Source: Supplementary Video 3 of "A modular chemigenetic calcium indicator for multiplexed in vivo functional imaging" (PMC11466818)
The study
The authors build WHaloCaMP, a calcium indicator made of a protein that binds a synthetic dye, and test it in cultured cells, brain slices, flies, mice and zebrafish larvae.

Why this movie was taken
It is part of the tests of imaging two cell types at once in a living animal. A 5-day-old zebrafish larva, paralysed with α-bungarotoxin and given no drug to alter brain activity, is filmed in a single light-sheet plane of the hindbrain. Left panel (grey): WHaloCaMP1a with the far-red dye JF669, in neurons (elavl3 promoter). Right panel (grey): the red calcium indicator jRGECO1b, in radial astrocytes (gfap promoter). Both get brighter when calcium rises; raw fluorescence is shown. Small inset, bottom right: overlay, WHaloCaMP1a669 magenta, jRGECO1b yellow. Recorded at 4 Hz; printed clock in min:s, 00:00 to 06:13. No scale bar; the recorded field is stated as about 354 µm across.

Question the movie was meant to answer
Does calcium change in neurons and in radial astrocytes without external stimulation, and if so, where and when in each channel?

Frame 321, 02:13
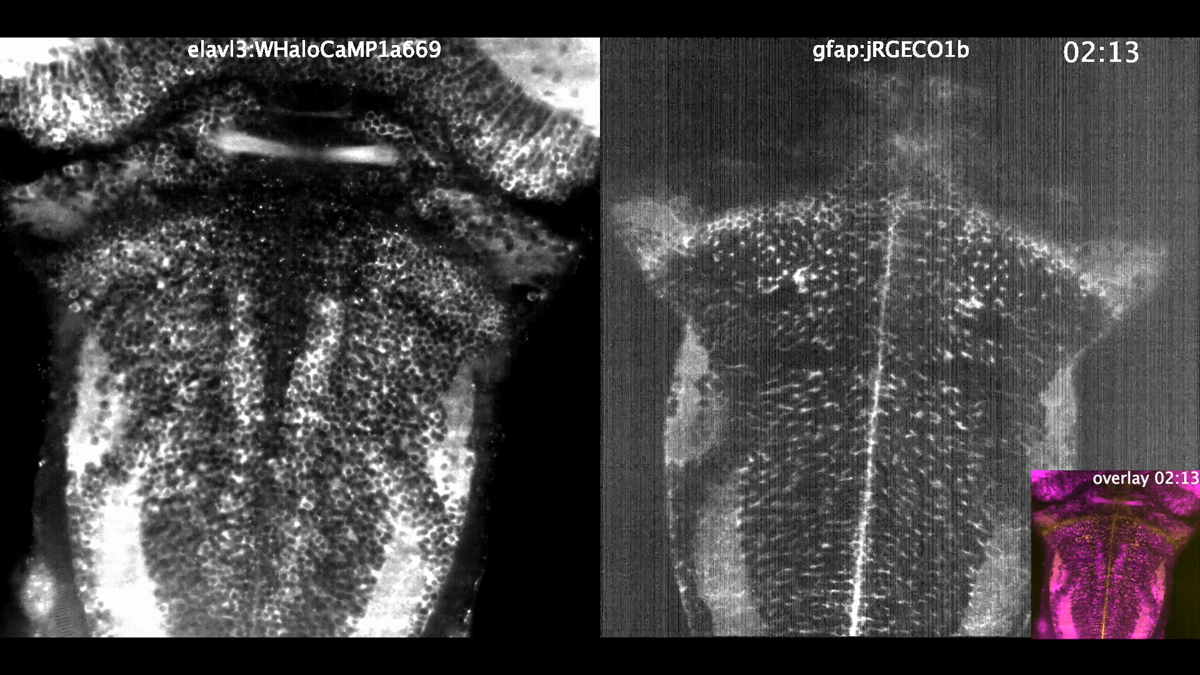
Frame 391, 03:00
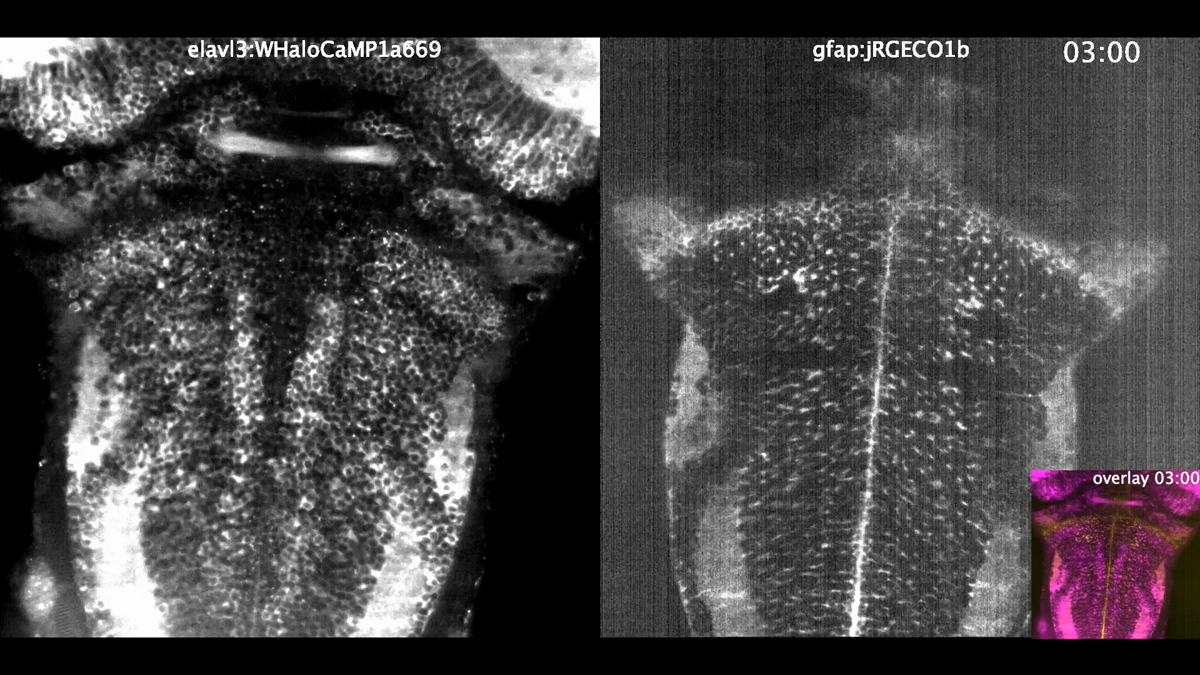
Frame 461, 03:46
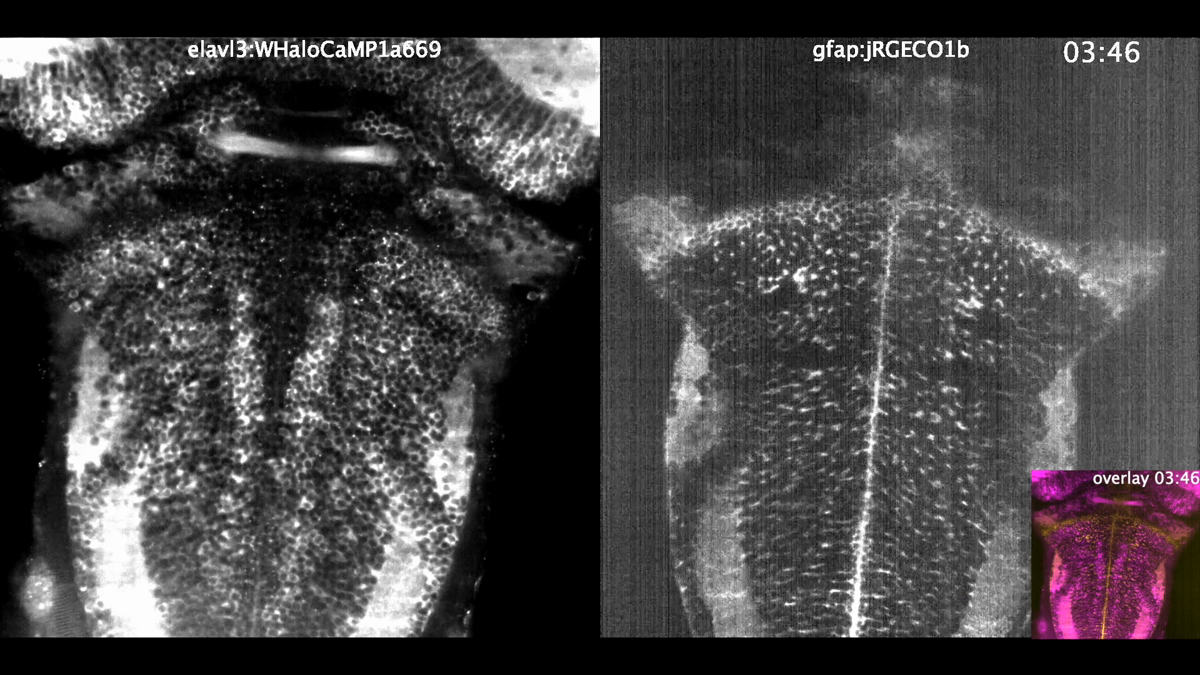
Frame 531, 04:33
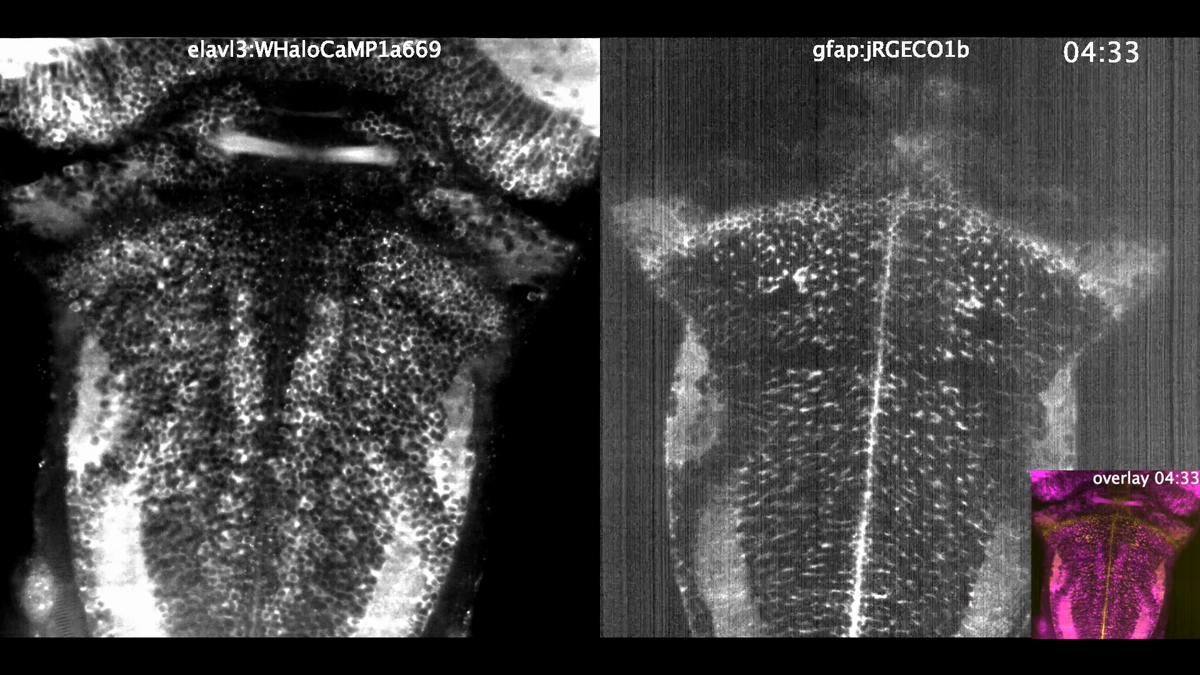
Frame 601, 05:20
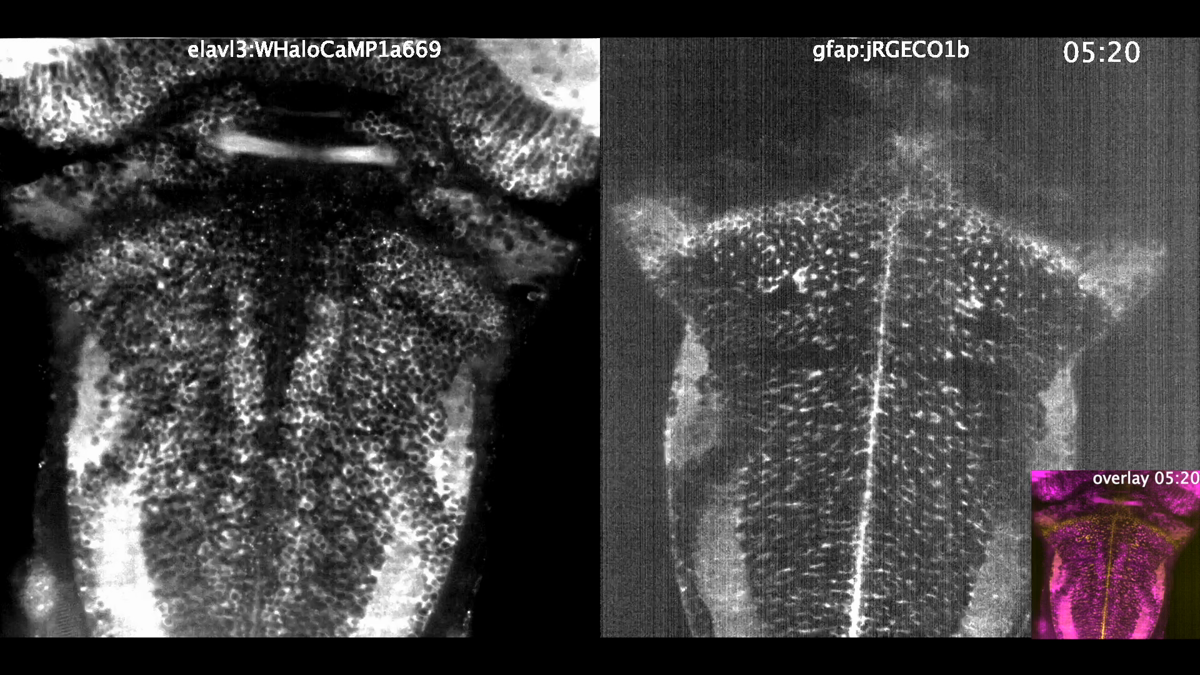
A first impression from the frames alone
Slow astrocyte branch rise lasting tens of seconds without a matching rise in local neuronal neuropil. Seen: jRGECO1b in the rostral lateral neuropil climbs from about 03:20, reaches about 10% on one side and 5% on the other by 03:46, and falls by about 04:25. Space outside the brain does not rise, and neuronal neuropil shows no similar half-minute rise. The two sides peak at different times (plateau to about 04:15 on one, peak near 04:17 on the other). Known: in larval zebrafish, noradrenaline can raise radial astrocyte calcium slowly. Inference: the branches may respond to a modulator or to summed activity elsewhere. Column bursts at 03:36, 03:44 and 04:14 and the mirrored pair at 03:56 all fall inside this window, but three column bursts at 01:57-02:13 had no such rise, so simple summation of column firing is not enough. Slow focal drift could contribute, although the fall back argues against drift alone.

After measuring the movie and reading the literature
Slow astrocyte calcium rise in left hindbrain zone
In one undisturbed zebrafish larva, the fine branches of support cells (radial astrocytes) in a zone at the left side of the hindbrain raised their calcium once for about half a minute, while the average nerve-cell calcium in the same zone changed by less than about 1%.

Radial astrocytes send fine branches into the lateral neuropil of the hindbrain. The first reader saw calcium there climb and fall over about a minute on both sides while local neurons stayed quiet. The left side holds; the right is doubtful.

What cannot be tested comes first. There is one event in one untreated larva. The files have no calcium-independent glial reference, no swim record, no noradrenaline sensor and no blocker, so the cause is open.

Seen. In the left zone jRGECO1b rises about 7% (about 13% above background), with half-maximum from 225 to 261 s, the largest of 48 windows. Of 15 small patches, 12 have their best window at the event and 1 goes the other way. On the right the rise is 2-3%; only 3 of 11 patches peak with it and 2 go the other way, so chance overlap is about as likely as a real partner. The neuronal signal in the left zone changes by 0.5%, rank 5 of 34 windows; an injected 1% hump ranks first. Against this, 3 of 15 left patches also have a small neuronal maximum then, at most about 1.1%. Off-brain regions are flat. A slow one-way axial drift runs through the movie, but nothing extra happens during the event.

Corrected. The left zone switches on abruptly at about 222-226 s, not gradually from 200 s. The left oscillator column bursts at about 222 s, and a small left cluster is active for about 25 s from then. The cluster was found by searching, and only 1 of 2 left bursts was followed by a large rise. Remote triggering is a lead. The quiet-neuron claim applies to the zone's mean only.

Inferred. A spontaneous regional event in astrocyte processes fits best. A brain-wide noradrenergic rise fits less well: 312 mid-hindbrain spots change by a median 0.65%, though 19 exceed 5%.

Source paper. The text does not describe this. Fig. 4i has an unlabelled glial streak at about 240-255 s. Supplementary Figs 20 and 21 show other larvae; the large glial bursts in Fig. 21 sit near block starts, like the onset response here. Under 4-AP the same larva shows a broader, sustained rise, not a clean repeat.

Literature. The nearest paper opened, PMC8706707, reports spontaneous radial-glia events of about 11 s in 5-day cerebellum, including processes. What is left is one longer hindbrain example with a simultaneous neuronal channel.

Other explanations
(1) Trigger by remote same-side neurons (compatible with the best explanation): about 35%. For: left cluster, slow filter, r 0.77, shift p <0.01, but picked after a pixel search (top-50 correlation 0.606 versus null maximum 0.599); left pod after left bursts +2.3%, p 0.02. Against: 1 of 2 left bursts carries that mean (+3.6% versus +1.0%); right bursts and right pod: 4 of 5 steps positive but mean +0.5%, p 0.26.
(2) Noradrenaline or another global modulator: about 20%; untested. Against: known responses are broad; here 312 bright gfap spots in the middle hindbrain change by a median 0.65%, with 15 above z 2 and 19 above 5%, and corner triangles change by under 1%. Those 15-19 spots leave limited wider recruitment possible.
(3) Weak local neuronal drive: about 15%. For: +0.48% in the left zone and 3 of 15 patches. Against: under 1%, and rank 5 of 34.
(4) Focus drift or movement: about 4%. Against: no excursion during the event.
(5) Stripes, illumination or display scaling: about 3%.
(6) Neuronal bleed-through: about 2%.
(7) The right-side rise is chance overlap: about 50%. Pod-to-pod correlation 0.45 against null values up to 0.42, and 0.16 without the event; 3 of 11 patches.

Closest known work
Nearest: PMC8706707 (passages read): paralysed larvae, gfap-GCaMP6s; spontaneous events in cerebellar radial glia, mostly somata but some processes, about 11 s at 5 dpf, and waves. It cites Chen et al. 2020 for hindbrain astrocyte events of 12±5 s at 6 dpf (original not found or opened). Same: age, cell type, spontaneous, local. Left as new: one roughly 36-s event in lateral hindbrain neuropil with a simultaneous neuronal channel.
PMC8215280 (passages read): review; spontaneous microdomain events in Bergmann glia processes persist, at a lower rate, under TTX; zebrafish futility rises are global. Same: glial events without spiking. Differs: mouse, or evoked.
PMC12265949 (passages read): noradrenaline drives zebrafish astroglial calcium through alpha1 receptors. Differs: evoked.
PMC12889612 (passages read): astrocyte jRGECO1b raised in a futility state. Differs: behaviour-evoked, brain-wide average.
PMC6707163 (passages read): neuronal and glial imaging in seizure models. Differs: convulsant.
PMC9297858 (abstract only): eaat2a mutants.

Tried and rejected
Rejected as full explanations: movement and focus, illumination and saturation, bleed-through. My first focus test used templates beside the event, which biases it; it was replaced by templates from outside the event. Not upheld: a firm two-sided event (3 of 11 right patches); right-column bursts driving the right pod (r 0.36, shift p <0.01 at a 2 s filter in a check, but step +0.5%, p 0.26); both left bursts driving the left pod (1 of 2 clearly); Video 4 as a clean repeat; the corner triangles as the site.

